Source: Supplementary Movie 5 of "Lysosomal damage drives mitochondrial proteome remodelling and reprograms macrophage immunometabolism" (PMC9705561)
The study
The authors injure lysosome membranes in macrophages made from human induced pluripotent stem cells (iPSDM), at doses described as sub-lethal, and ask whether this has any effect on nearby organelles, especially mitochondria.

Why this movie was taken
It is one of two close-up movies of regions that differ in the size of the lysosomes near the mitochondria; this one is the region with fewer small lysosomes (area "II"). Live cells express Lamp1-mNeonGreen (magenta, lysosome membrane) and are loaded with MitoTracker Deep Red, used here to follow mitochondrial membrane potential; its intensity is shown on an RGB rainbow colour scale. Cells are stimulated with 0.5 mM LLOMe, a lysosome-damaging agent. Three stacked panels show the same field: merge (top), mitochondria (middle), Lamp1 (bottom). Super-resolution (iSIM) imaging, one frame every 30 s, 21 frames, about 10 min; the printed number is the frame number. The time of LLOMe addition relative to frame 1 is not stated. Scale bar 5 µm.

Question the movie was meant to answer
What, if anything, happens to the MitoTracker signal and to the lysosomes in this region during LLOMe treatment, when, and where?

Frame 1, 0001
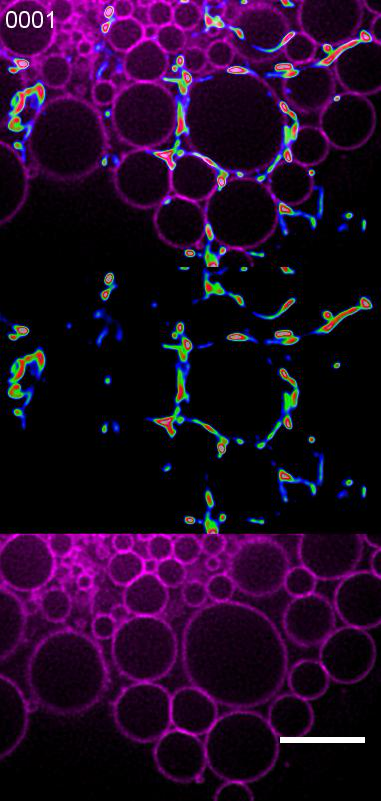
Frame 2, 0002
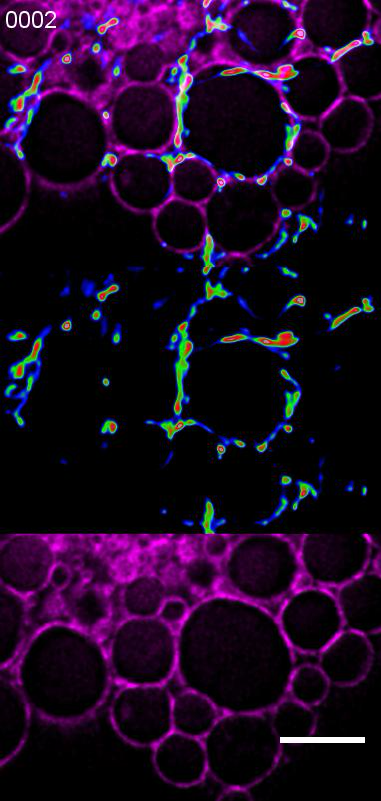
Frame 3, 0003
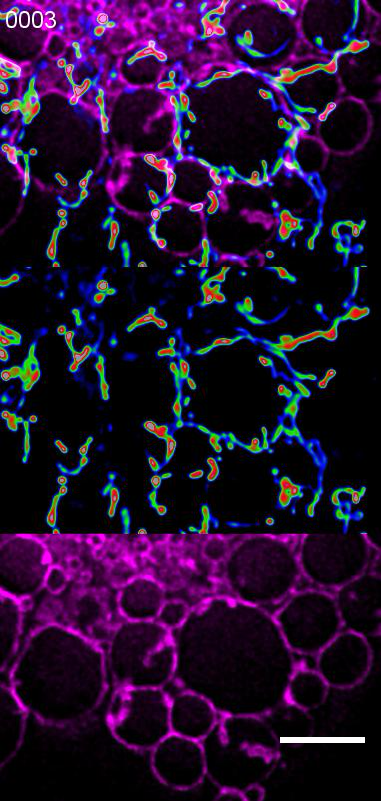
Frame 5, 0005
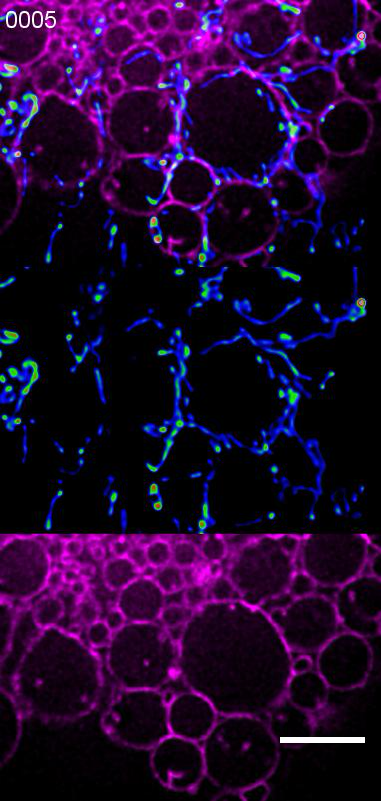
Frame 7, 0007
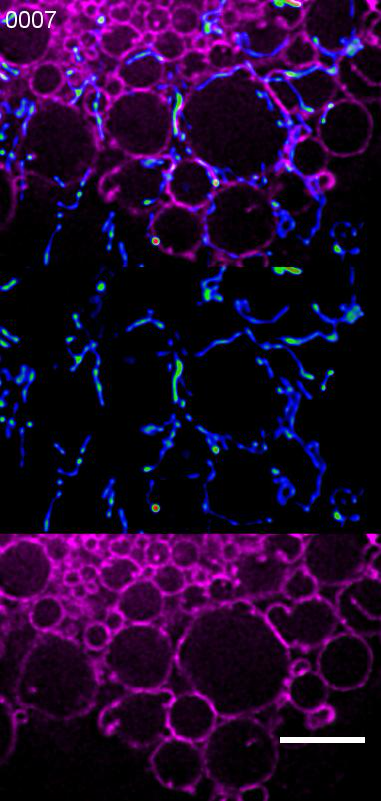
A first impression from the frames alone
Abrupt, largely in-place loss of MitoTracker before the clear lysosome deformation. Seen: strands keep their courses while signal steps down, with total signal down about 60% by the earlier note, and the loss then slows. The largest lysosome is still a closed ring. The summary records a smaller fall over the same frames in the companion region of this cell. Known: MitoTracker Deep Red loading depends on potential, but retained dye is an imperfect reporter of later changes. Inference: mitochondria may respond to an early small leak or a diffusible signal such as calcium, or directly to the drug, rather than to visible collapse. Depth change and bleaching could add to the drop.

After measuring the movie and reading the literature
Mitochondrial dye drops as lysosomes deform
In one macrophage treated with a lysosome-damaging drug, the mitochondrial dye really does fall within a few frames, but a few lysosomes are already buckled when it starts, a focus shift inflates the drop, and the paper already plots it.

The tests that would settle the cause cannot be run: there is no vehicle movie, no potential-independent marker, no recorded LLOMe time and only one cell. What follows concerns that cell.

The first reader saw mitochondria lose MitoTracker in place between frames 3 and 5 while the largest lysosome stayed closed. The loss is real, its size is overstated, and placing it before lysosome deformation does not hold for the field.

Total decoded signal falls 60%, but frame 3 is a poor baseline. From frame 2 to 3 the imaged plane appears to shift: signal area doubles and a neighbouring cell comes into view. Among strands visible in all of frames 1-6, signal does not fall over the first three frames, then drops 25% and 17%, then pauses; 33 of 35 blocks fall. These strands also brighten by 14% at the shift, so focus contributes even here. The exact size depends on the colour scale.

Lysosomes are not all intact when the fall begins. By eye, three near the largest contain folded membrane at frame 3; a strict lumen test confirms 2 of 12, and the largest is clear. The folds may have come into view with the plane change, so their onset is uncertain. Against a simple local-leak account, mitochondria beside folded lysosomes do not dim consistently more than those beside intact ones. Cause therefore stays open: calcium, proteases and direct drug action are untested here.

Bleaching alone is unlikely. Supplementary Fig. 6c shows cells with the same labels at 30 s frames, no LLOMe in the legend, still bright by eye at 600 s.

The paper already reports this step. Fig. 4j plots area II as flat to 90 s, abruptly lower at 120 s, then slowing, and the text says loss is faster beside enlarged lysosomes. Protease inhibitors partly preserve TMRM at 1 h. In melanoma cells LLOMe also depolarises mitochondria.

One side result: Fig. 4l's panels, labelled 30 s apart, match every third movie frame. Fig. 4j fits that sampling for area I (r=0.997, seven by-eye points) but not distinctively for area II. Methods mention both 10 s stacks and 20-30 s imaging, so the true interval is unclear.

Best reading, about 60%: an early LLOMe-linked dye loss, with a few lysosomes already deformed, inflated by refocusing (25% that focus is the main cause). As a new finding it scores low.

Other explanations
1. Mainly focus or depth change (about 25%). For: total signal rises in all views f2-3; persistent strands also brighten 1.14; a neighbouring cell appears at f3 and falls alongside (1, 0.62, 0.44); all views rebound together at f9 and f21. Deconvolution was used and can alter intensities. Against: strands register well after f3 and Lamp1 edge sharpness holds.
2. Mainly bleaching or light damage (about 8%). For: steady later decline, neighbour fades. Against: no fall f1-3, pause f5-6, Supplementary Fig. 6c stays bright.
3. Mitochondria respond before any lysosome damage, or LLOMe acts on them directly (about 7%). For: field-wide fall unrelated to folded lysosomes; the neighbour dims. Against: folds present at f3; neighbour is faint, 38 strand pixels seen from f2. Protease inhibitors partly preserve TMRM at 1 h, a different timescale.
4. Colour-scale artefact alone: rejected, the fall survives every gamma tested.

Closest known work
Nearest: PMC9705561 (source; opened). Same cell, same drop, plotted. Left as new: only the observations that folds are present at f3, that the plane shifts before it, and that figure and movie clocks disagree.
PMC12566822 (opened): LLOMe lowers JC-1 potential in melanoma cells, partly prevented by bafilomycin and MG132; 1 mM, 2 h, plate assay, no order of events.
PMC7224388 (opened): cytosolic lysosomal proteases and lost acidity immediately after LLOMe; no potential data in passages read.
PMC10627182 (opened): a different far-red dye bleaches about 15% over repeated scans at 50 nmol/L; only a guide.
PMC4043491 (opened): LLOMe rupture and necrosis; the search found only reference-list hits on mitochondria.
PMC12871838 (abstract only): LLOMe amyloid ruptures lysosomes mechanically, a lead for the folds.

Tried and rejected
Went against my reading: folded lysosomes do not have consistently dimmer neighbours; the lower-left fold seen by eye fails the lumen test; area II does not support the every-third-frame timing; persistent strands brighten 1.14 at f2-3, so part of the later drop may be focus; decline resumes at f6-8. No useful gradient with distance from the largest lysosome (0.59, 0.50, 0.51) or vertical position (0.52, 0.58, 0.48). Neighbouring cell too faint as a control. First lumen script stopped early and was rerun on 12 lysosomes. Searches found no minute-scale LLOMe-calcium-mitochondria paper.

